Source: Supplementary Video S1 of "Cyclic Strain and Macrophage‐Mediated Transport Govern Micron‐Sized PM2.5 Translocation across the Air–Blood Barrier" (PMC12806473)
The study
The authors build a lung-on-a-chip model of the air-blood barrier, with human A549 lung epithelial cells and HUVEC endothelial cells on opposite sides of a flexible porous PDMS membrane, plus macrophage-like dTHP-1 cells in some experiments. They use it to study how breathing-like stretching and macrophages affect the passage of micron-sized particles.

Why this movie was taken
It shows the A549 epithelial layer while the supporting membrane is cyclically stretched by negative pressure. The supplement says the cytoskeleton is stained red; the single channel appears orange-red. Imaging is by IX83 fluorescence microscope. Strain is first 5% (chosen to represent resting breathing), then 15% (chosen to represent pathological overstretch). The membrane is 20 µm thick with 8 µm pores. There is one panel, with no clock, scale bar or strain label in the two frames seen. Frame interval, stretching frequency and the time of the change in strain are not given for this movie. No particles or macrophages are mentioned for it.

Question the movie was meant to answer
How does the epithelial layer respond to cyclic stretching, and does the response differ between the two strain levels?

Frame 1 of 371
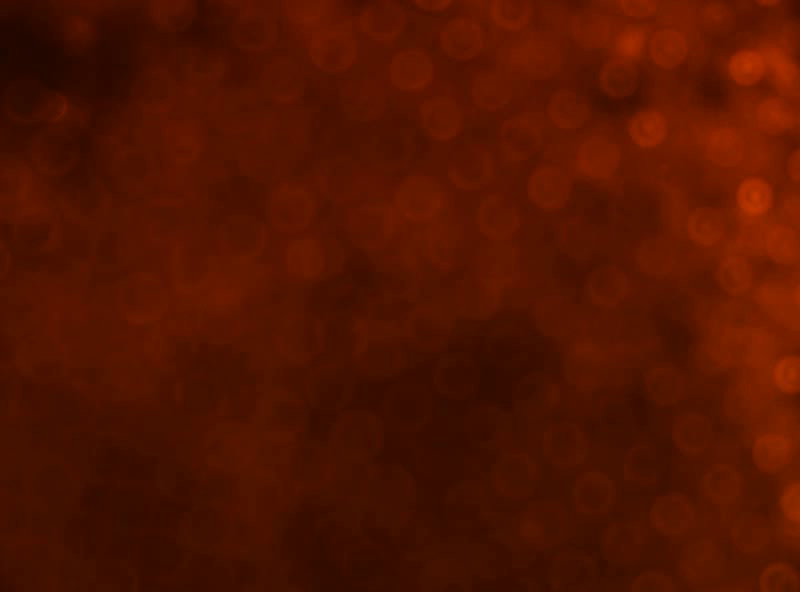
A549 cells, a human lung carcinoma line with alveolar type II features, stand in here for the air-side epithelium of the air-blood barrier, spread on a porous elastic PDMS membrane. In such a layer, actin filaments anchor through integrin adhesions to the membrane and through cadherin junctions to neighbouring cells, so when suction stretches the membrane the strain passes directly into the cytoskeleton. In other epithelia, modest cyclic strain is absorbed elastically or by slow remodelling of actin and junctions, whereas large strain can open gaps between cells or detach them. The experiment asks which of these follows at 5%, modelling resting breathing, and then at 15%, modelling overdistension.

At this moment the layer gives no sign of its mechanical state, since a single frame cannot tell rest from stretch. The cytoskeletal stain spreads as a diffuse, uneven haze, stronger toward one side, which suggests uneven cell cover or a tilted or bowed membrane. Neither stress fibres nor cell borders are resolved, because the layer is largely out of focus. The scattered round, ringed spots are probably defocused rounded cells or membrane pores, and this frame cannot separate the two. The darker patches therefore cannot yet be called gaps in the epithelium.

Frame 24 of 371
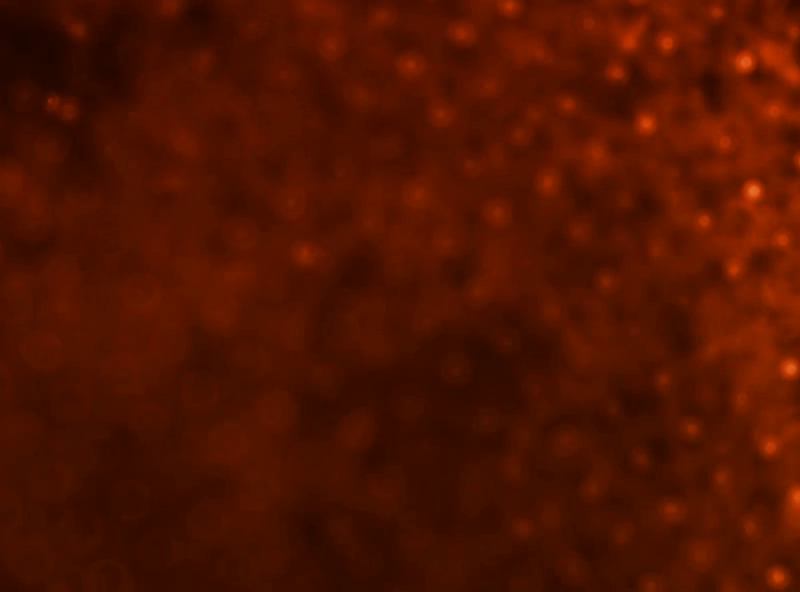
The epithelial layer has not visibly stretched or rearranged. It comes gradually into focus, with small reversals on the way, so the change is axial and tells us little yet about the cells. The ringed spots shrink into compact bright points while keeping their neighbours, so the cells are not contracting or condensing actin. The points shift together by only about half their own width, and their spacing stays within about 1% wherever it can be read. A 5% in-plane strain between these two moments should have spread them noticeably. The sharpening could come from refocusing or from the membrane slowly bowing under suction, and the movie cannot yet separate these.

The rings now look like blurred images of small, strongly stained sources. On the readable side they sit on a regular square lattice, so they mark the pores of the membrane, not rounded cells. Stained cell material, or dye, probably collects in them. If each is an 8 µm pore, neighbouring pores lie roughly 40 µm apart. A mottled texture emerges around them, perhaps individual cells, but only on one side, consistent with a tilted or curved membrane. The dark patches still cannot be called gaps.

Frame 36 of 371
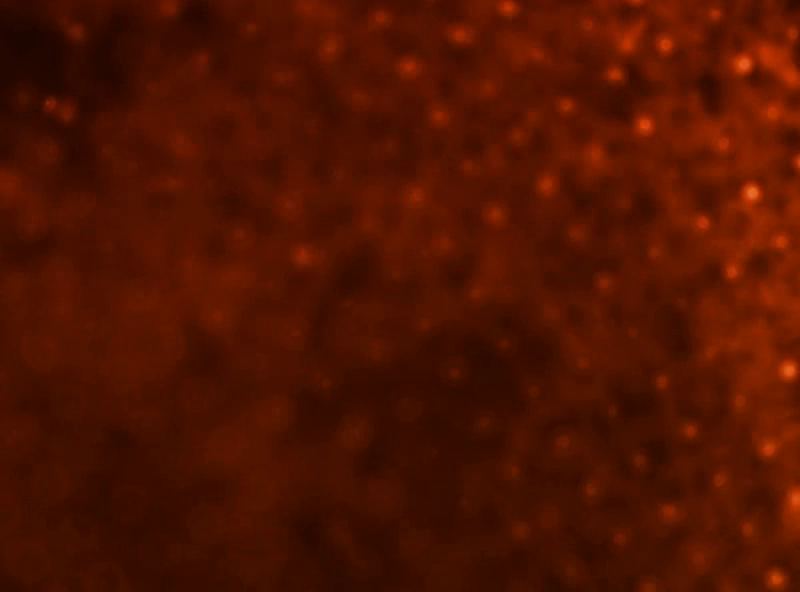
The epithelial layer still shows no in-plane stretch. It softens partway out of focus, stays soft for several frames, then returns sharper than before, all while the stained pores keep their neighbours and spacing. The pores shift together only very slightly. A 5% difference in strain between the two end frames would have separated widely spaced pores clearly, so those frames show either rest or the same phase of a cycle. The softer frames between them show no obvious spreading either.

The membrane may be bowing and relaxing under suction, carrying the cells through the focal plane, but a single excursion without a repeating rhythm could equally be refocusing.

With better focus, pores appear within the central dark region too. They show that the membrane continues there, not that cells cover it, so thin or missing epithelium remains possible. The cells show no detachment or new gaps, although their junctions remain unresolved.

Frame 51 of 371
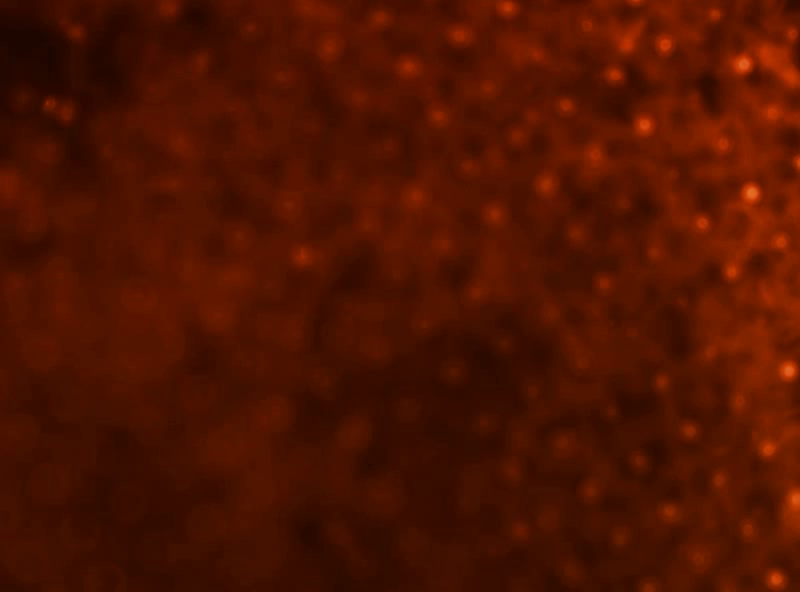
The membrane snaps the epithelial sheet through the focal plane and out on the other side, holds it there, then brings it back. Pores first sharpen across the whole field for a single frame, then cells and pores blur almost completely for about six frames. The few pores still traceable then are small faint dots, not the broad rings seen when the sheet was blurred earlier, so it now lies on the opposite side of focus. On return it comes sharply into focus again and settles into nearly the same partial focus as before. Such an abrupt start and stop makes suction-driven bowing more likely than refocusing.

In the sharp views, a stained meshwork between the pores surrounds dark ovals slightly larger than a pore, probably A549 cytoplasm around unstained nuclei.

The pore lattice also acts as a strain gauge. Its spacing differs by less than 1% between partial focus and the deep swing, and about equally along and across the field, so a 5% stretch is not demonstrated here. The cells show no new gaps or detachment after this excursion.

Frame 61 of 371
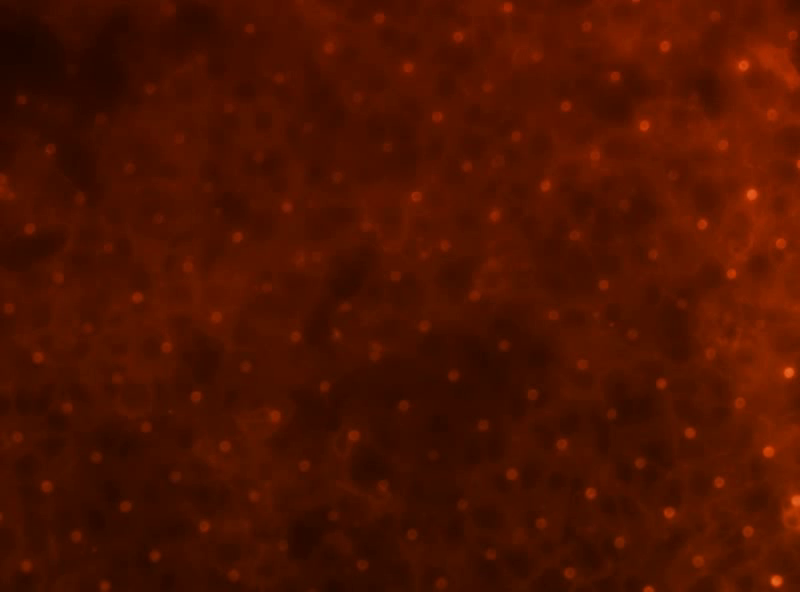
The membrane carries the epithelial sheet abruptly past level again, less far than the first time, and lets it settle near level. The sheet holds still at first, then within about one frame the pores far from the brightly stained edge turn crisp while those toward the dark corner and the upper bright edge blur, the reverse of the starting pattern. Over the next few frames the upper field sharpens too, until pores are readable nearly everywhere. A field that slopes through focus and then becomes almost evenly sharp suggests that the sheet changes shape, so suction remains more likely than refocusing. Pores far apart keep their separation to within about 1%, so the cells carry no visible 5% strain between these moments.

The focal plane now lies near the pore openings, which appear as small discs, while the bright cell meshwork seen earlier fades to faint outlines around dark ovals, probably nuclei. That weaker meshwork is therefore not evidence of actin loss. Pores also shine in the dark corner and the central dark region, where thin or missing epithelium remains possible. No new gap appears.

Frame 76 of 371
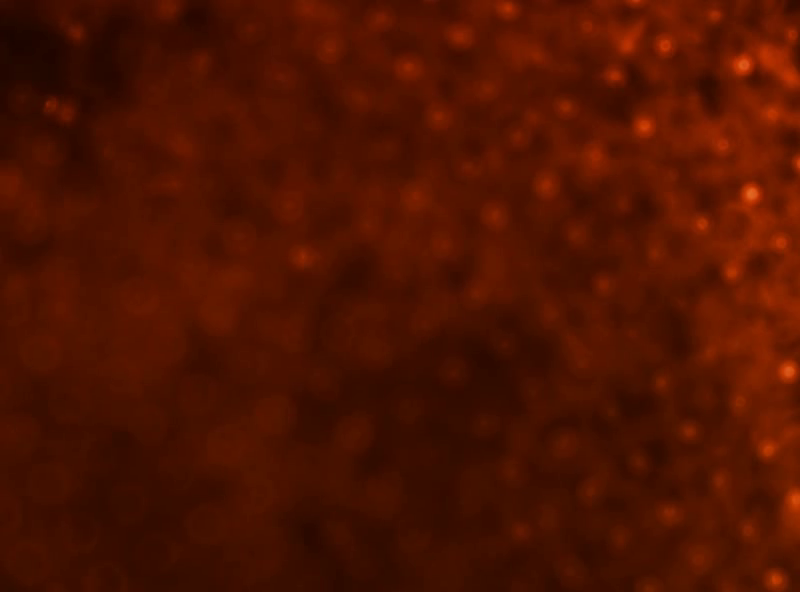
The epithelial sheet changes shape with its membrane, going from nearly level to tilted or bowed without measurable in-plane strain. Blur starts on the side far from the brightly stained edge and spreads inward within a few frames, and then the layer holds still. The bright edge stays near focus throughout. Refocusing alone cannot readily turn a uniformly sharp field into a sloping one, so suction probably moved the membrane. Which posture is rest is unknown. Pores on the readable side keep their spacing to within about 1%, so no 5% stretch shows there.

Early in the move, the cytoskeletal meshwork around dark ovals briefly returns, supporting my view that actin was not lost. A small stained pair then sharpens in the dark corner while nearby pores blur, so it sits at another height. It is probably a rounded cell or debris above the membrane; it comes into focus rather than detaching. No new gap is evident, although the blurred side cannot be judged.

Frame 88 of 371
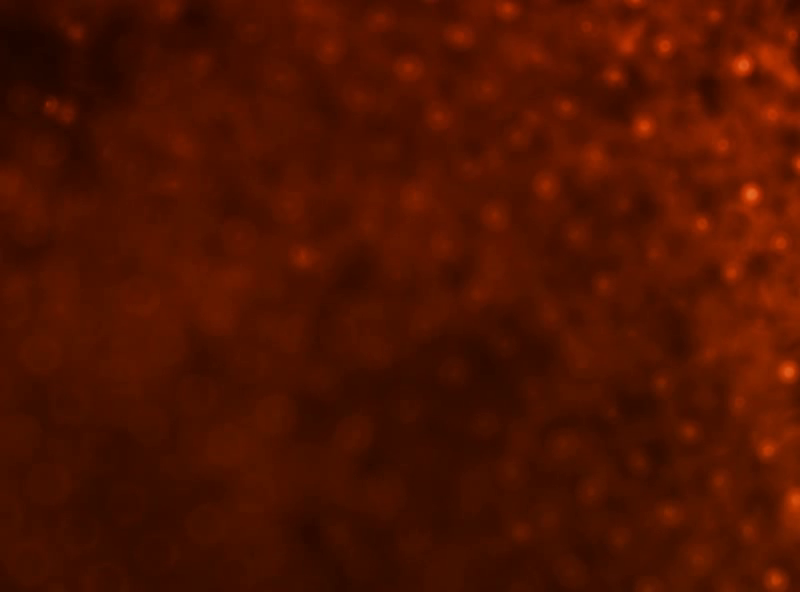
The epithelial sheet goes through one full cycle of membrane movement and returns to almost exactly its starting posture, so the deformation is reversible over this cycle. The sheet flattens abruptly, bringing pores into focus across the field, holds briefly, then tilts or bows back more slowly, blurring from the side far from the brightly stained edge. The preceding interval ended with the same gradual tilt. This recurrence strengthens the case for pressure-driven motion, probably fast switching followed by slower pressure change or viscoelastic recoil, though which phase is suction remains unknown.

Between the flat and tilted postures, readable pores keep their spacing to within about 1%, so the cells mainly ride an out-of-plane motion and 5% strain is still not shown here.

As the sheet tilts, the cytoskeletal meshwork and its dark ovals reappear in place near the bright edge, with no visible tearing there. The small pair in the dark corner also keeps its place, so it is probably attached rather than drifting.

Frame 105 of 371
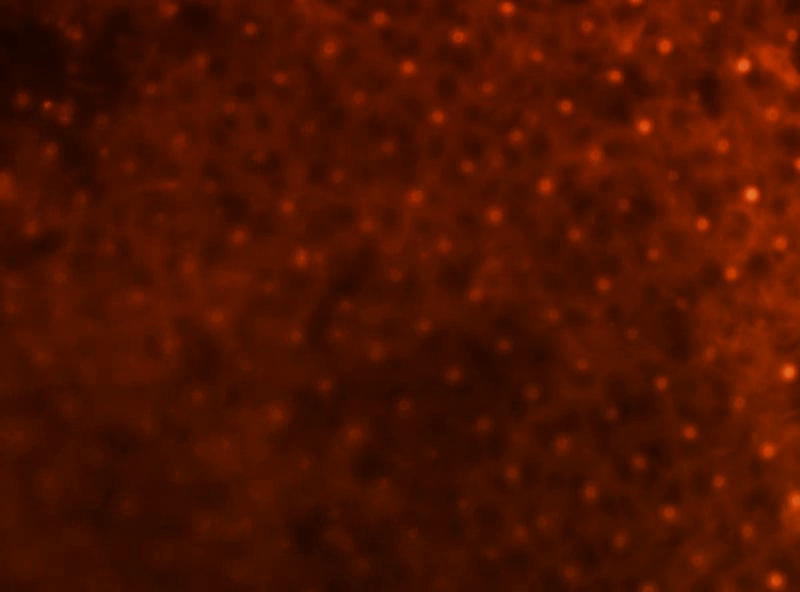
The epithelial sheet repeats the same membrane movement: it holds its tilted or bowed posture, flattens abruptly, stays flat briefly, then tilts back more gradually. Blur returns first on the side far from the brightly stained edge, and the sheet is only partway back now. This recurrence makes cyclic pressure the most likely driver. Matching pores keep their spacing to within about 1% between flat and tilted postures, so the cells still show no 5% in-plane strain.

The return also reveals the layer's depth. Pores are sharp first; then, as the sheet tilts, the cytoskeletal meshwork around dark ovals stands out across much more of the field than before. The A549 cell bodies therefore probably lie at a slightly different height from the pore openings. The small pair in the dark corner reappears in place with the meshwork, supporting attachment on the cell side.

Larger dark patches keep their outlines, so no gap visibly opens or widens. The dark corner shows pores but little meshwork, suggesting sparse cover that was already present.

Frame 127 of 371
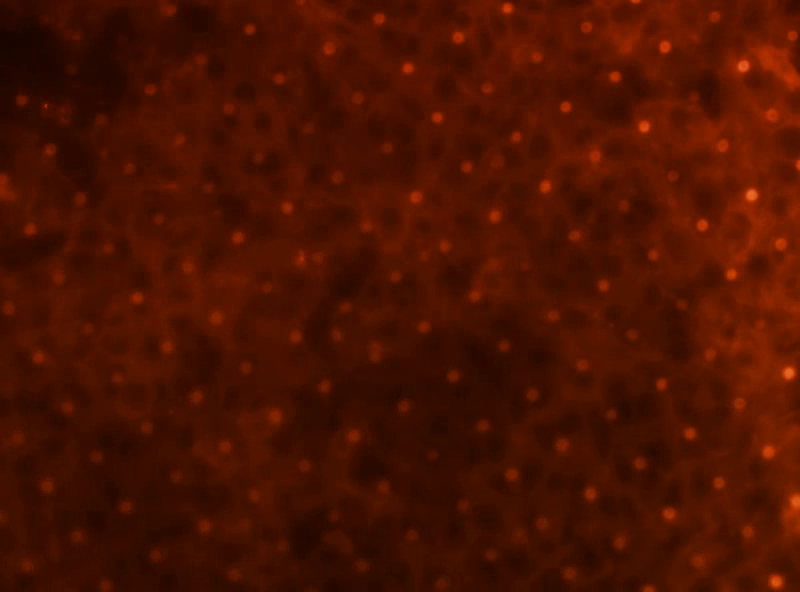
The epithelial sheet completes another membrane cycle: it finishes tilting or bowing, holds that posture, then flattens abruptly and stays flat. Blur covers all but the brightly stained edge during the hold, and pores sharpen across the whole field within a few frames. The fast release supports pressure switching, although I cannot tell which posture is suction. Near the bright edge, pores readable in both postures keep their spacing to within about 1%, so the cells there still show no 5% strain. Elsewhere, the tilted phase is too blurred to measure, so local strain could be missed.

Once flat, the far side shows faint cytoskeletal meshwork and dark ovals between pores, so A549 cells probably still cover much of the region that could not be judged while tilted. Elongated dark patches there and near the centre keep their outlines, which argues against progressive gap opening over this cycle. Junctions remain unresolved, so smaller openings cannot be excluded.

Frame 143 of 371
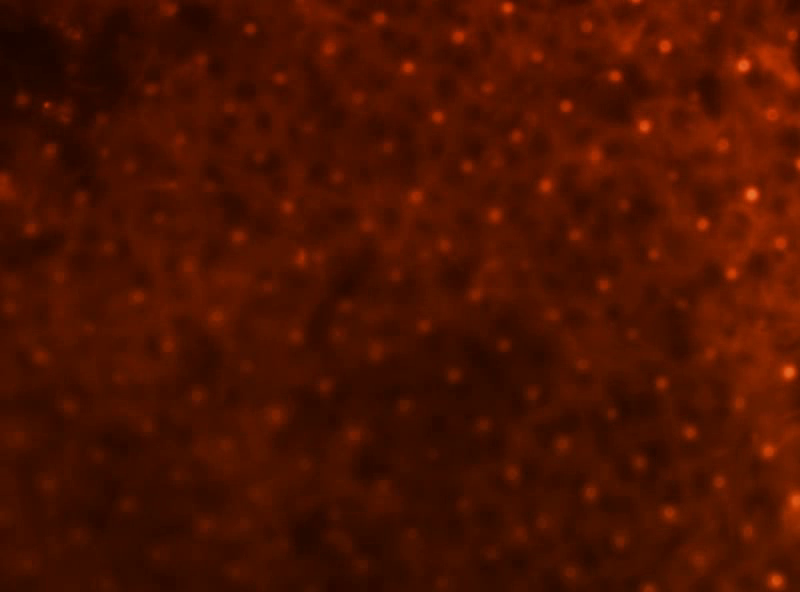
The epithelial sheet goes through another reversible membrane cycle: it tilts or bows over a few frames, blurring inward from the side far from the brightly stained edge, holds still, then flattens quickly. The steady hold and quick return again suit switched pressure, with the cells following passively. The return is not quite complete, because pores at the far lower corner remain soft while the cytoskeletal meshwork around dark ovals is clearer elsewhere, consistent with cell bodies lying at a different height from the pore openings.

My last note called the far side too blurred to measure while tilted, but here a few pores persist as faint rings. Their spacing roughly matches the flat state, to within about 2%, so a uniform 5% in-plane strain is unlikely there too, though smaller or local strain could be missed.

The larger dark patches and the small pair in the dark corner return in place, so this cycle leaves no visible new gap or detachment. Junctions remain unresolved.

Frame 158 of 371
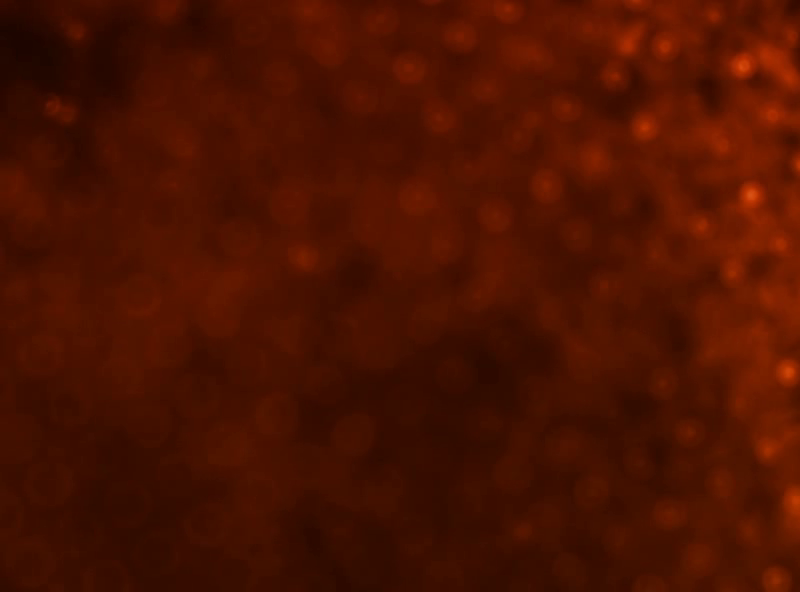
The epithelial sheet finishes flattening, then its membrane carries it back into the tilted or bowed posture. The incomplete return in my last note was only a moment caught mid-movement, because pores soon sharpen to the far corner. The tilt then starts gradually and ends quickly, which suits continuing pressure cycling.

As the sheet tilts, focus passes from the pore openings to the cytoskeletal meshwork and dark ovals, then to the small pair in the dark corner, which blurs in turn. The cells and the pair therefore probably lie at different heights from the pores, and the pair stays in place, as an attached cell or debris would.

Faint pore rings on the far side keep their distance from pores at the bright edge to within about 1%. Tilt could foreshorten a real stretch, but spacing along the bright edge is equally unchanged, so 5% strain remains undemonstrated. Larger dark patches keep their places, and no new gap is evident, although the blur would hide small ones.

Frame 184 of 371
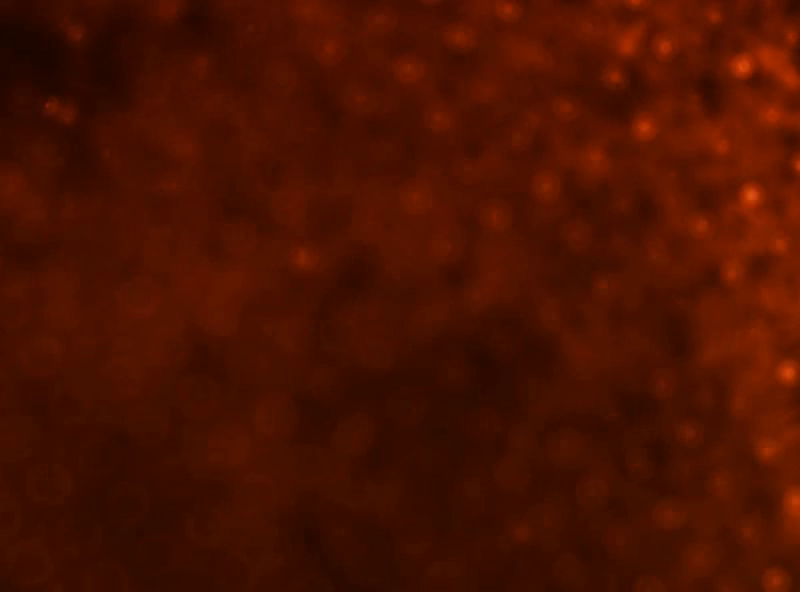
The epithelial sheet rides its membrane through another reversible cycle: it holds the tilted or bowed posture, flattens quickly, then tilts back. Blur in the tilted phase deepens briefly and then eases slightly, so the membrane is a little less displaced now than at the start. The next flattening may be beginning, or the pressure may be drifting slightly during the hold.

Early in the tilt, pores, meshwork and dark ovals can all be read together on the far side, where strain had been hardest to measure. Pores there keep their flat-state spacing to within about 1%, and the dark patches between them keep their size and place. The A549 cells there are therefore not visibly stretched or pulled apart in this part of the movement, although peak tilt remains too blurred for a fine test.

At its deepest, this tilt is slightly stronger than the last ones, continuing a slow deepening over recent cycles that pores show as gradually broader rings. Creep of the membrane, a slow rise in suction or some focus drift could cause it. It is not a step, so I cannot identify a switch to 15% strain. No new gap or detachment is evident.

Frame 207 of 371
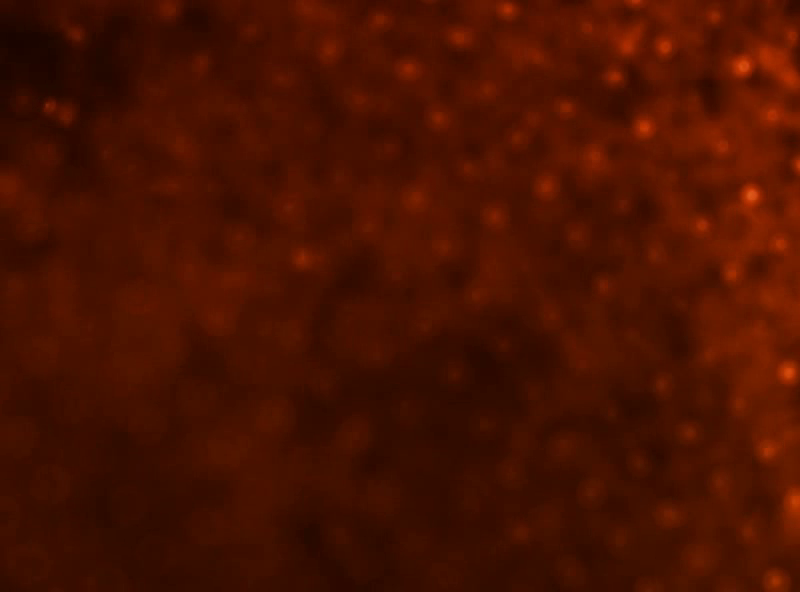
The epithelial sheet completes another passive cycle on its membrane: it flattens quickly, tilts or bows back slowly and then faster, holds, and has begun to recover. This answers my last question: the slight easing of blur was the start of a flattening, not pressure drifting during a hold. The similar easing now probably begins the next one.

The tilt goes clearly deeper than in earlier cycles, so that even pores at the brightly stained edge become broad rings. Flattening still brings the sheet back near its usual level posture, so the swing itself has probably grown rather than only the focus drifting. The growth is gradual, as creep of the elastic membrane or rising suction would produce, and does not mark a step to 15%.

Pores remain traceable across part of the field at this depth and keep their flat-state spacing to within about 1%, so the A549 cells there show no uniform 5% in-plane strain near peak displacement, let alone 15%. The far side remains too blurred to test at that phase. As the sheet recovers, meshwork, dark patches and the small pair return in place, with no lasting gap or detachment, although unresolved junctions could hide small openings.

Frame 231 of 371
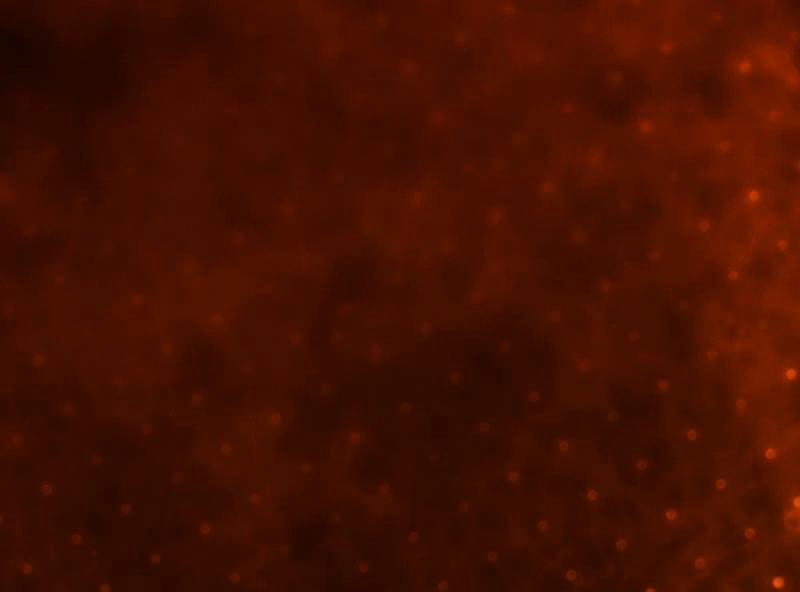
The epithelial sheet completes another cycle, then its membrane swings past the flat posture further than in any cycle since the first. It flattens and tilts or bows until even pores at the brightly stained edge become broad rings, the deepest tilt of the repeating cycles so far. It then eases partway and softens again before it snaps through level in about one frame. In most recoveries the lower far side sharpened last; now pores there are crisp while those in the upper field blur, so the sheet has probably crossed the focal plane to its other side. The flat posture is therefore a mid-travel position here. A larger pressure swing, perhaps the step to 15%, could cause this. One overshoot could also be a baseline shift, and the first full swing also overshot, so depth alone does not identify a strain.

The cells still show little in-plane strain: pores readable at both ends spread by at most about 1%, near the measurement limit. The fading meshwork and missing pair in the dark corner fit loss of focus, not actin loss or detachment. The larger dark patches keep their places.

